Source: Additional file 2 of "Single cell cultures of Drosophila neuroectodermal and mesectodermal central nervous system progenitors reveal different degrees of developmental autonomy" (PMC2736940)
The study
The authors remove single precursor cells of the central nervous system from Drosophila embryos at early gastrulation, before their first post-blastoderm mitosis, and grow each alone in culture. They compare what each cell does with the known lineages in the embryo, to separate cell-autonomous properties from those needing outside signals. Two precursor types are studied: mesectodermal midline progenitors and neuroectodermal cells.

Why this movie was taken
It is part of the time-lapse tracing of midline progenitors. A cell taken from the ventral midline at stage 7/8 was placed in a drop of serum- and insulin-supplemented Schneider's medium on glass. The view is a single greyscale transmitted-light panel; no fluorescent marker is described. The genotype for this movie is not stated. Time-lapse cultures were kept at about 22°C. The printed clock gives real time (h:min:s), from 20:08 to 06:27, apparently passing midnight, so about 10.3 h. There is no scale bar; a midline progenitor is about 12 µm across.

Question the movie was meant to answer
How does a midline progenitor, and any cells it may produce, behave over time when isolated from the embryo, in division, shape, position and fate?

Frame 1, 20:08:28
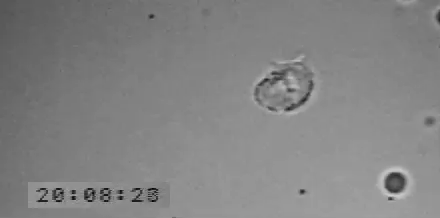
This culture isolates a single mesectodermal progenitor from the Drosophila ventral midline, along with whatever cells it produces. In the embryo, these cells express the regulator single-minded and meet at the midline when the mesoderm invaginates. They then carry out their first post-blastoderm mitosis, triggered by Cdc25/String, in near synchrony, and their descendants become midline neurons and glia. There, neighbours supply contacts and signals such as Notch and EGF-receptor ligands. Here no other cells contact the progenitor, leaving its inherited state and the supplemented medium to support it. Any timed division, directed movement or outgrowth would therefore point to an internal programme, although serum and insulin may permit it.

The progenitor appears alive and attached to the glass: its outline is a smooth oval without blebs, and one side extends a thin, ruffled sheet, probably an actin-driven lamellipodium. Granular organelles fill the cytoplasm and a paler interior region may be the nucleus, though without a marker this is a guess. A faint internal dark line and slight indentation of the lower margin leave open whether this is one cell or two daughters still pressed together. No neurite is visible, and fate cannot yet be read from shape.

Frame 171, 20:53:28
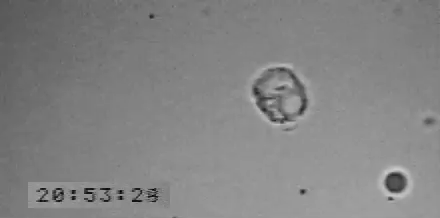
The isolated midline material now looks more like two daughters in tight contact than one undivided progenitor. For about a minute at 20:16 the body pinches into two lobes with a dark line between them, and it is round again by 20:17, with a smaller pale compartment set off on one side until about 20:22. A dark boundary returns, at times crossing the whole body (about 20:31 and 20:46) and meeting a notch in its margin, as two apposed membranes would. The brief pinch could be a late stage of the first division or two existing daughters sliding against each other; no rounding with a steadily deepening furrow is seen, so the timing of that division stays open. A fold in a single cell remains possible, since the boundary changes orientation and is less clear by 20:53.

The body stays about the same size and in nearly the same place, but its outline shifts repeatedly between rounded, squared and lobed within minutes. Cortical actomyosin contraction, and perhaps the daughters rolling over each other, would explain this. The thin sheet at one edge has withdrawn, and a faint arc lies beyond the opposite edge, so protrusion appears transient, with no lasting direction. A clear round region is probably a nucleus, possibly a vacuole. No neurite has formed.

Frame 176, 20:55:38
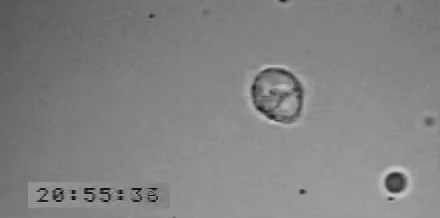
The midline cells keep remodelling their surface without dividing further or moving off. Within about a minute the margin beside the clear region was drawn to a blunt corner, towards the faint arc outside it. A minute later the corner had rounded up and the arc was no longer visible. A small protrusion or adhesion that briefly held the membrane and then let go would fit, with cortical actomyosin tension restoring the smooth oval. The arc could also have been a thin membrane fold passing through focus.

The internal boundary is clear again, now running obliquely from one margin into the interior and setting off the pale region, with a second line branching from it. This favours apposed membranes of daughters that are shifting or overlapping, but it does not settle their number. The pale region changed from round to wedge-shaped, so my reading of it as a nucleus is weaker; a vacuole or a thin part of one daughter is as likely.

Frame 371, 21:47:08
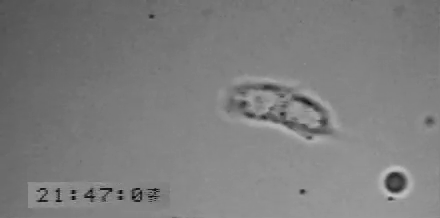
The two midline daughters are now resolved as separate cells and are spreading on the glass while still joined. The oblique boundary persisted at 21:04, became a cleft between two lobes by 21:12, and by 21:21 the cells lay side by side. Without rounding or a new furrow, this looks like sisters uncurling from an overlap rather than a fresh division, though late cytokinesis is not excluded. Granular organelles line their contact, which adhesion molecules such as cadherins probably hold.

The pair has flattened and stretched steadily: by 21:47 it is about a third longer than at 21:21 and about two-thirds longer than the rounded body at 20:56. The ends advance in opposite directions, so the cells stretch without clearly migrating as a unit. One daughter has a diffuse lamella-like edge; the other tapers into a thin process, visible at 21:38 and still present at 21:47. It could be a filopodium, retraction fibre or early neurite. Each cell contains a pale area, and one holds a dark spot like a nucleolus, which revives the nuclear reading.

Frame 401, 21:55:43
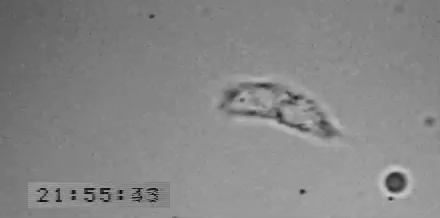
The two midline daughters stay joined and keep stretching the same way, each now tapering at its free end, so the pair is becoming spindle-shaped. The stretch is not steady. Around 21:50 the cells shortened and bulged, then lengthened again by 21:53, as expected if actomyosin contraction pulls against adhesions at both ends. That brief compaction was not mitotic rounding: both cells kept their pale centres and no furrow formed.

The thin process has lasted since 21:38 at the same pole, where cytoplasm gathers into a dark, thickened base. This persistence fits an anchored protrusion better than the earlier transient ones, but its faint tip has not clearly lengthened, so calling it a neurite is premature. The opposite daughter's diffuse edge has sharpened into a corner, probably as its lamella was drawn in or consolidated.

Granular organelles ring the pale regions for most of the interval, supporting interphase nuclei, then look patchier in the process-bearing cell at 21:55, perhaps through organelle movement or a focus change.

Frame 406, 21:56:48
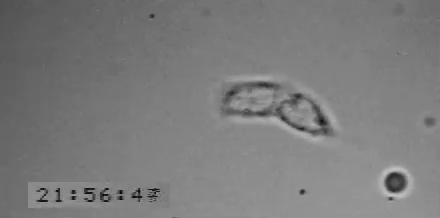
The two midline daughters tighten slightly and now read more clearly as separate, complete cells held at a narrow junction. The process-bearing daughter has drawn into a compact teardrop with a dark rim all round, including the side facing its sister, and a shallow notch marks where they meet. Its tip has pulled back a little and the thin process beyond is barely visible. The other daughter has lost its pointed corner for a blunt end. A modest cortical contraction against adhesions that still hold would produce this, much like the compaction near 21:50, so stretching continues to alternate with recoil.

Granular organelles again encircle the pale centre of the process-bearing cell, so their patchiness a minute ago was brief, perhaps a focus effect. The dark spot in its sister is no longer distinct, which weakens its reading as a nucleolus; it may have been a mobile granule. Neither cell shows mitotic rounding or a new furrow.

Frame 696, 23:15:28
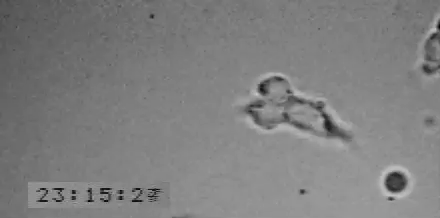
The daughter without the process divides, turning the pair into three cells. It stays spread with a clear round nucleus until about 22:57, then draws in its free end and becomes a smooth, bright-rimmed ball by about 23:02, while its nuclear outline fades by about 23:07. This is mitotic rounding, as adhesions loosen and cortical tension rises. A furrow cuts across it at 23:09 and two similar-sized lobes are separated by a deep constriction at 23:10, within about two minutes, as expected for actomyosin-driven cytokinesis. The lower daughter briefly throws out small blebs at 23:11–23:13, probably as cortical tension peaks at the end of division, and by 23:15 it has a pointed tip, probably an early protrusion. The two daughters lie side by side across the pair's long axis.

The sister stays elongated, with its nucleus-like clear region intact, so the two are not dividing in synchrony. Its process lengthened and thickened by 22:49, holding despite slight shortening at 23:15. A young neurite is more plausible, though a traction-holding protrusion remains possible. In the embryo, midline precursors that become neurons divide once more at stage 11, whereas those that become glia do not divide again (PMC3203113). A neuronal pair beside a glial cell is therefore one possible reading, but no marker tests it. Other cells entered the field by 22:49 without touching this group, so direct contact cannot explain the division.

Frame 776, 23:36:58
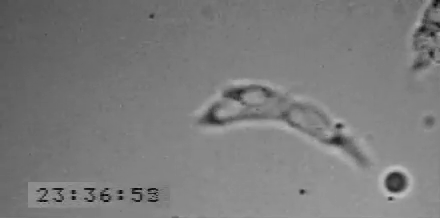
The new daughters are leaving their rounded, post-mitotic state and spreading again, as cells do once cytokinesis is complete and the cortex relaxes. At 23:18 a dark boundary separates them. The lower daughter pushes its pointed tip outward first, fastest before about 23:26; the upper one stays domed until about 23:25, then flattens and tapers in the same direction by 23:29. By 23:36 each contains its own clear oval, probably a re-formed interphase nucleus, with dark cytoplasm gathered toward its free end. The boundary between them is now faint, probably because the thin cells overlap.

Their undivided sister keeps its oval nucleus and extends its process more slowly away from them. The trio has lengthened by about a third and bowed into an arc, as expected if the cells pull outward on the glass while adhesion holds them together. Both poles now taper, so a process alone does not distinguish neuron from glia, and the neurite reading remains open.

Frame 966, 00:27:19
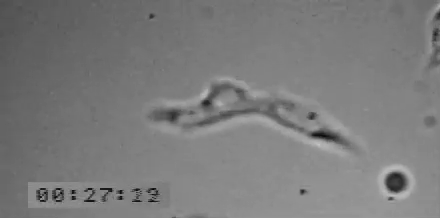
The three midline cells are diverging in behaviour, with no new division. The lower daughter from the recent division does most of the travelling: its free end advances throughout, fastest before about 23:45, while the cell thins and dark cytoplasm collects behind the tip. Actin-driven protrusion gripping the glass would explain this. Its sibling stays mid-chain, loses its earlier taper and by 00:27 bulges out as a compact dome around a clear centre. It has probably lost glass adhesion or is being squeezed up as the lower cell stretches beside it. Early mitotic rounding seems less likely so soon after division.

At the opposite pole, the undivided cell's process barely advances and shortens slightly by 00:27, while its base condenses and its nucleus becomes hard to outline. The trio therefore lengthens by roughly a fifth, mostly from one end, and stays joined. Having held its position for nearly an hour, this process looks more like an anchor than a steadily growing neurite, though a pausing neurite is possible.

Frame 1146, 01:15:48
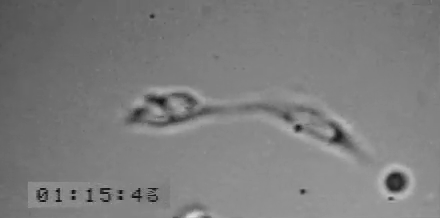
The midline trio is resolving into a pair and a single cell joined by a thin bridge, without another division. The link between them thins first: between about 00:41 and 00:45 it narrows to roughly half its width and then stays that thin. The compact mid-chain daughter holds its place until about 00:52, then moves toward its sibling, so the bridge lengthens, and by 01:15 their two clear ovals, probably nuclei, sit side by side. This daughter also flattens from a dome to a lens without dividing, so early mitosis now looks unlikely. Actomyosin contraction may be pulling its body along adhesions while it holds on to its sibling, whose free end advances only slowly and unevenly.

Because the link thins before the body moves off, passive stretching by that movement cannot be its only cause; cytoplasm may have been withdrawn from it first. By 01:15 the bridge is roughly as long as a cell body. It could be a neurite-like process or membrane drawn out as the bodies part; which cell supplies it is unclear.

The undivided cell's body hardly shifts and its outer process gains little, still consistent with an anchor. Its nucleus-like oval becomes clear again, while a dark spot wanders to its margin, suggesting a granule or surface particle rather than a nucleolus.

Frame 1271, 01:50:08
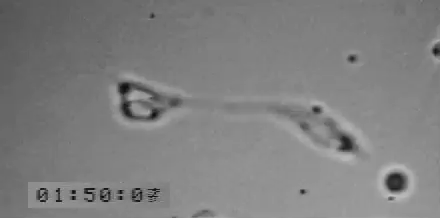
The recently divided siblings rearrange from tandem to abreast and pull farther from the third cell, without any new division. The sibling that led the chain withdraws its tip between about 01:27 and 01:33, as the pair becomes compact and the clear ovals, probably nuclei, come to lie across the chain axis. By 01:38 each sibling has dark cytoplasm at the free end, and one advances past the old front, probably the cell that had trailed. Shared adhesion, with one cell losing its grip on the glass as the other protrudes, would explain this exchange.

The bridge lengthens by roughly a third, mostly after 01:44, when the pair's rear draws in. It is now faintest beside the pair's cone-shaped base, suggesting passive stretching as the bodies part, though a neurite from either side remains possible.

The undivided cell keeps its place, and its outer process gains no length, so it still acts more like an anchor.

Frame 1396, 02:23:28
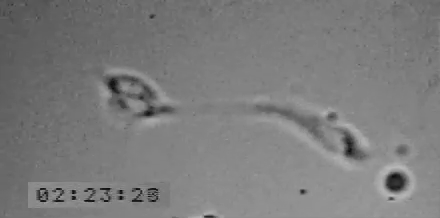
The siblings briefly lose their hold on the glass and recover it, showing that the chain is under tension. By 01:55 the pair rounds up, its free ends draw in and its base slides toward the bridge, as expected if adhesions release and actomyosin tension or bridge recoil pulls the bodies back. This is unlikely to be mitosis: both clear ovals persist, the notch between the cells follows their existing boundary, and they respread as two. The free ends advance again, mostly by 02:11, slightly past the old front. The pair is then roughly stationary while its shape changes: by 02:23 one sibling is lens-shaped and pointed, while the other has a thin, faint margin, probably flattened lamella.

The bridge shortens and relengthens with the pair, supporting stretching over steady neurite growth. By 02:23 the third cell tapers into it as a denser stalk, so cytoplasm from both sides probably contributes, with the middle thinnest. That cell keeps its place and its outer process still gains no length, though its dark cytoplasm becomes a crescent beside the nucleus-like oval.

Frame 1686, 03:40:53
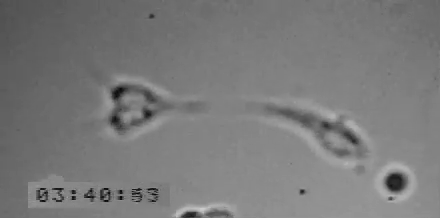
The two siblings hold their position, become mirror-like, and begin to bear fine processes at their free corners, with no new division. By 02:36 the flattened sibling regains a firm margin, and each cell again shows a clear oval with dark cytoplasm concentrated at its corners. A faint process leaves one corner by 03:14, while the other sibling's brief downward spike disappears; by 03:40 both have a thin extension pointing away from the bridge. These could be filopodia or early neurites, but the bodies also draw back slightly after 03:14, so retraction fibres could account for part of their length.

Contents move along the bridge. A dark swelling sits near its middle at about 02:33–02:42, continuous with the third cell's stalk, which then recedes toward that cell. From about 03:25 a second swelling leaves the siblings' base and creeps toward the third cell; by 03:40 it is near the middle. A growth cone advancing along the bridge, a travelling packet of cytoplasm, or the retracting tip of a process from the third cell could each do this. In any case, living processes meet or overlap here, so purely passive stretching looks less sufficient. The third cell's outer taper becomes blunt as its dark crescent spreads around the nucleus-like oval, suggesting that its former anchor is being resorbed.

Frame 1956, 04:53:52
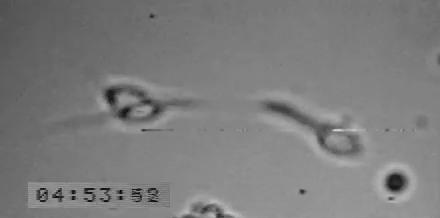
The lower sibling is now putting out a probable neurite, and the earlier mirror symmetry of the pair is lost. Its faint outer process thickens near the body and lengthens mainly after about 04:30; by 04:53 it reaches well past its 03:40 limit and is longer than the cell body. The body slips only slightly toward the bridge, too little to account for this length, so retraction fibres become a weaker explanation. Actin-driven tip advance with microtubule support is likely, but unlabelled here. The upper sibling's finer process persists to about 04:31, then fades but stays just detectable to 04:53.

The dark swelling in the bridge completes its journey from the siblings, pausing near the middle at about 03:50–04:00 and merging with the third cell's stalk by about 04:15. At about one and a half progenitor widths per hour it is slow: fast organelle transport would take about a minute, so an advancing growth cone or a retracting process tip fits better. The bridge's middle then becomes faint.

The siblings do not divide; they slide into an oblique overlap, each with its own outline and pale centre. The third cell briefly regains a pointed outer end near 03:52, then rounds into a pale body with one dense stalk directed into the bridge. This unipolar shape resembles that of many insect neurons, but morphology alone does not establish fate.

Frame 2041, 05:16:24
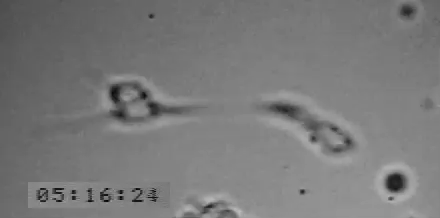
The two siblings re-sort from an oblique overlap into a compact stack, which clarifies which cell owns which process. The upper sibling briefly tapers toward the bridge at 04:57, then rounds up above its partner, and by 05:12 its dark corners sit clear of the bridge. The lower sibling appears to supply both the bridge stalk and the long outer process, making it roughly bipolar, though an overlapped upper process could be hidden. Its outer process persists without clear net growth. The fine process at the upper sibling's outer corner is more distinct again from about 05:05, so its earlier fading was perhaps a focus effect.

The third cell's body draws toward the bridge, mainly after 05:08, while its stalk thickens and its inner end largely holds. Soma translocation, probably driven by actomyosin along an adherent process, would explain this. The dark spot that has long wandered over this cell's surface passes across the neck to the other flank at about 05:00–05:03 and then shows as a small knob beside the neck. An adhering particle or granule explains it better than a new bleb, so it is not by itself a sign of stress. No cell divides, and fate remains unresolved.

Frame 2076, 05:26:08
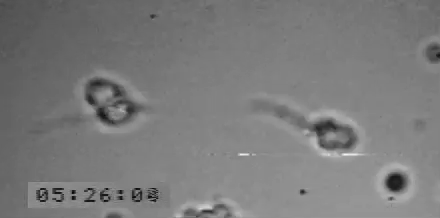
The bridge between the siblings and the third cell has apparently parted, or thinned past visibility. Its faint middle is lost between about 05:18 and 05:19, and the lower sibling's stalk shortens fastest from then to 05:22, reduced to a short stub by 05:26. Over the same minutes the pair shifts outward while the tip of its long outer process largely holds, so that process shortens from its body end; the upper sibling's fine process is no longer distinct once its body has moved over that place. Release of bridge tension, with actomyosin pulling the bodies toward the outer anchor, would explain this. Both siblings become compact ovals with their clear centres intact, not a division.

The third cell's stalk keeps its inner end in place without the bridge, so it is probably that cell's own process, anchored to the glass. Its dark contents fade while the cell's neck darkens, probably as cytoplasm returns to the body, and the translocation toward the bridge stalls. The body itself changes outline from minute to minute: at 05:20, just after the bridge is lost, it is a small ring with a beaded dark rim, and at 05:21 it is stretched again. This points to strong cortical contraction, while the knob beside the neck is probably the same adhering particle as before. Whether this is healthy remodelling or early stress is unclear.

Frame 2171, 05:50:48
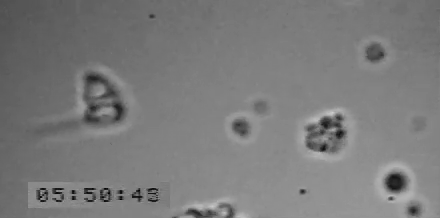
The third cell is apparently dying, probably by apoptosis, while the two siblings stay intact. Blebbing starts abruptly: at 05:27 the body is a dark ball with a lobed bleb on its far side, and by 05:30 its outline has broken into dark lobes and its nucleus-like oval is hard to recognise. Its stalk breaks up at about 05:28 and is gone by 05:34, leaving a small round remnant fixed near its former tip. The lobes then change shape between views, including a smooth pale bleb at about 05:36–05:39, as in apoptotic blebbing, where caspase-activated actomyosin contraction lifts membrane off the cortex. Necrosis cannot be excluded without a marker. A second, denser round body drifts in from about 05:35 and comes to lie beside the stalk remnant by 05:50; it is not a piece of this cell.

In the embryo all posterior and about half of the anterior midline glia die by apoptosis, and the surviving anterior glia depend on Spitz from axons (PMC3203113). Lost contact, culture stress or an intrinsic programme could each explain the death here.

The siblings keep their pale ovals, resorb the inner stub and edge slightly toward the persistent outer process, which thickens without clear growth. The upper one sharpens an outer corner. Their survival in the same medium argues against general culture failure.

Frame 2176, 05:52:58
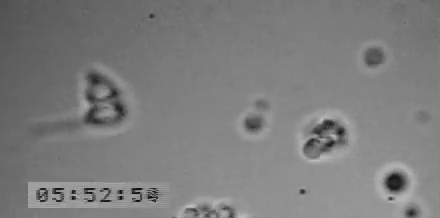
The third cell is still actively dying: its surface reorganises within a minute, so it is not yet an inert corpse. The many small lobes first gather into fewer, denser clumps by 05:51. By 05:52 a large, smooth, pale bleb bulges from the side facing the siblings, while dark granular contents stay behind it. Cytosol squeezed by actomyosin contraction into membrane detached from the cortex would explain this, and a sealed membrane is implied. That fits apoptotic blebbing, but a large, organelle-poor bleb can also come from osmotic swelling in secondary necrosis.

The stalk remnant does not move, so it is probably a piece of the dead cell's process still stuck to the glass. The denser round body beside it shifts by about its own width, as expected of loose material carried in by the medium.

The siblings keep their pale ovals. The upper one narrows toward its outer corner and the notch between them becomes clearer, probably cortical tension reshaping an existing contact rather than division. The lower sibling's outer process shows no clear growth.

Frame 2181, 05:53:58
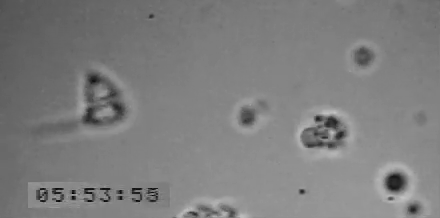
The third cell keeps blebbing, and its contents are breaking into more separate pieces. Within this minute the large pale bleb broadens and shifts around the cell margin, still facing the siblings. Dark material now lines one edge of it, and the granular cytoplasm behind has split into several dense clumps, one small clump standing apart at the periphery. A bleb that relocates this quickly probably reflects cytosol being pushed around under a detached membrane by residual actomyosin contraction, though rotation of the whole body could contribute. Clumping of the contents fits apoptotic fragmentation, but no fragment has clearly pinched off. The bleb has neither burst nor clearly ballooned, so progressive osmotic swelling gains no support, though secondary necrosis remains possible.

The loose round body between the cells moves again, as does another elsewhere, whereas the stalk remnant beside it keeps its place, as an adhering fragment would.

The siblings keep their pale ovals and outer process. The notch between them is shallower again, so its earlier sharpening was only a transient fluctuation.

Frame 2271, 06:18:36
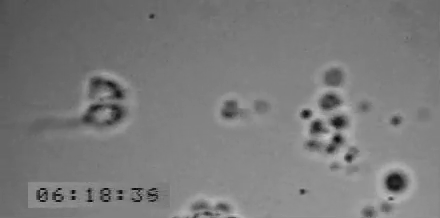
The third cell passes from blebbing to breaking apart, which strengthens the apoptosis reading. Its large pale bleb collapses and re-forms more than once: it is gone at 05:55, and a round one is back at 05:58 and at 06:00–06:02. Repeated retraction of this kind needs a contractile cortex and a sealed membrane, and argues against simple osmotic swelling. Between 06:02 and 06:03 the bleb is lost, and in the same minute a granular round body of similar size appears against the cell where a thin clear bulge had risen at 06:01. It is probably a released fragment, perhaps the bleb itself. The remaining mass loosens, fastest after 06:14, and by 06:18 it is a loose cluster of dense, rounded pieces. Membrane-enclosed apoptotic bodies would look like this, although secondary necrosis and bursting of some pieces remain possible. The outermost pale body drifted in from elsewhere and should not be counted as a fragment. No cell engulfs the remains, whereas in the embryo glia and macrophages clear such corpses.

The siblings stay intact. The upper one blunts into a dome, and a clear cleft forms along their boundary by 06:10, suggesting reduced contact rather than division. The lower one keeps its process; a faint farther tip is too indistinct to call growth.

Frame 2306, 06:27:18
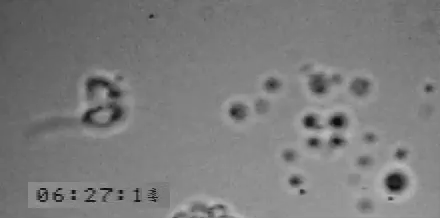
The third cell's breakdown is now essentially complete, leaving dispersed remains that fit apoptotic bodies. The larger granular piece separates from the cluster between about 06:19 and 06:22 and stays rounded, so it is probably membrane-enclosed. Four dense pieces remain grouped around a clear centre, more compact and distinct by 06:26, perhaps held by residual membrane or adhesion to the glass. Smaller bodies come and go between views, so fragments cannot be told from loose debris, and secondary necrosis remains possible.

The siblings survive, but between 06:26 and 06:27 the upper one becomes an irregular arch, its pale interior less clearly bounded toward its partner and the cleft partly obscured. This could be cortical remodelling, overlap or early stress. The lower sibling's process bends near its tip without clear growth, so it is flexible and perhaps only weakly held there.

Overall, the isolated midline cells divided, changed position and put out processes without other cells touching them, but one died; morphology leaves neuronal or glial fate unresolved.

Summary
A midline progenitor isolated on glass behaves as an adhesive, contractile system: protrusions grip and pull outward while cortical tension rounds the cells and contacts between relatives hold them together. The first division was not clearly seen; the body pinched into two lobes briefly at 20:16, and two daughters were distinct by 21:21. They spread and tapered while joined. One rounded from about 22:57, was cut by a furrow at 23:09 and became two cells by 23:10; the other did not visibly divide. The link to this third cell thinned to a bridge at about 00:45, and the two siblings then moved away from it, stretching the bridge, which recoiled and relengthened with them. From about 03:25 to 04:15 a dark swelling crept along the bridge from the siblings to the third cell, so living processes probably contributed. By 04:53 the lower sibling bore an outer process longer than its body. The bridge was lost at about 05:19. The third cell contracted at 05:20, blebbed from 05:27 and fragmented by 06:18, probably by apoptosis. The siblings persisted to 06:27, the upper one becoming irregular at the end.

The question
The movie answers this partly. It supports division without contact from unrelated cells: the 21:56 frame shows two cells, and rounding, furrowing and separation at 22:57–23:10 give a third. Shape and position change repeatedly: spreading (21:21–21:56), separation with a bridge (01:50), and process extension (04:53, 05:26). One cell probably dies (05:27–06:27), so relatives in the same medium diverge. Fate is not answered: spindle, bipolar and unipolar shapes do not separate neurons from glia. Another recording from the same study (Additional file 1) is described as ending similarly, with three progeny, one disintegrating and two becoming neuron-like, so this outcome may recur. Full autonomy is not shown, because sisters touched each other, serum and insulin were present, and this is one clone.

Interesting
1. Sisters differ in division. One divided at 23:09; the other had not by its death over six hours later. In the embryo, midline precursors of neurons divide once more and those of glia do not (PMC3203113), so a neuronal pair plus one glial cell would fit; unequal inheritance, contact between the sisters or different String/Cdc25 timing are possible routes. Sure of the difference, unsure of its cause. Test: image histone and cell-cycle reporters from before the first division, then stain Elav and Wrapper, across many clones.

2. Death closely follows bridge loss. The bridge faded by 05:19, the third cell contracted at 05:20 and blebs appeared at 05:27. Losing sibling contact or traction might remove survival support, as some midline glia in the embryo need Spitz from axons (PMC3203113). But the body was already drawing in from about 05:08, so early death or contraction may instead have broken the bridge. The timing is clear; causality is open. Test: cut bridges by laser with a caspase reporter, and add EGF-receptor ligand or block caspases.

3. The lower sibling's outer process outlasts the bridge while the bodies shift. It may be an anchored neurite or a glial traction process. Its persistence is clear, its identity uncertain. Test: label microtubules and actin live, then stain Elav and Wrapper.

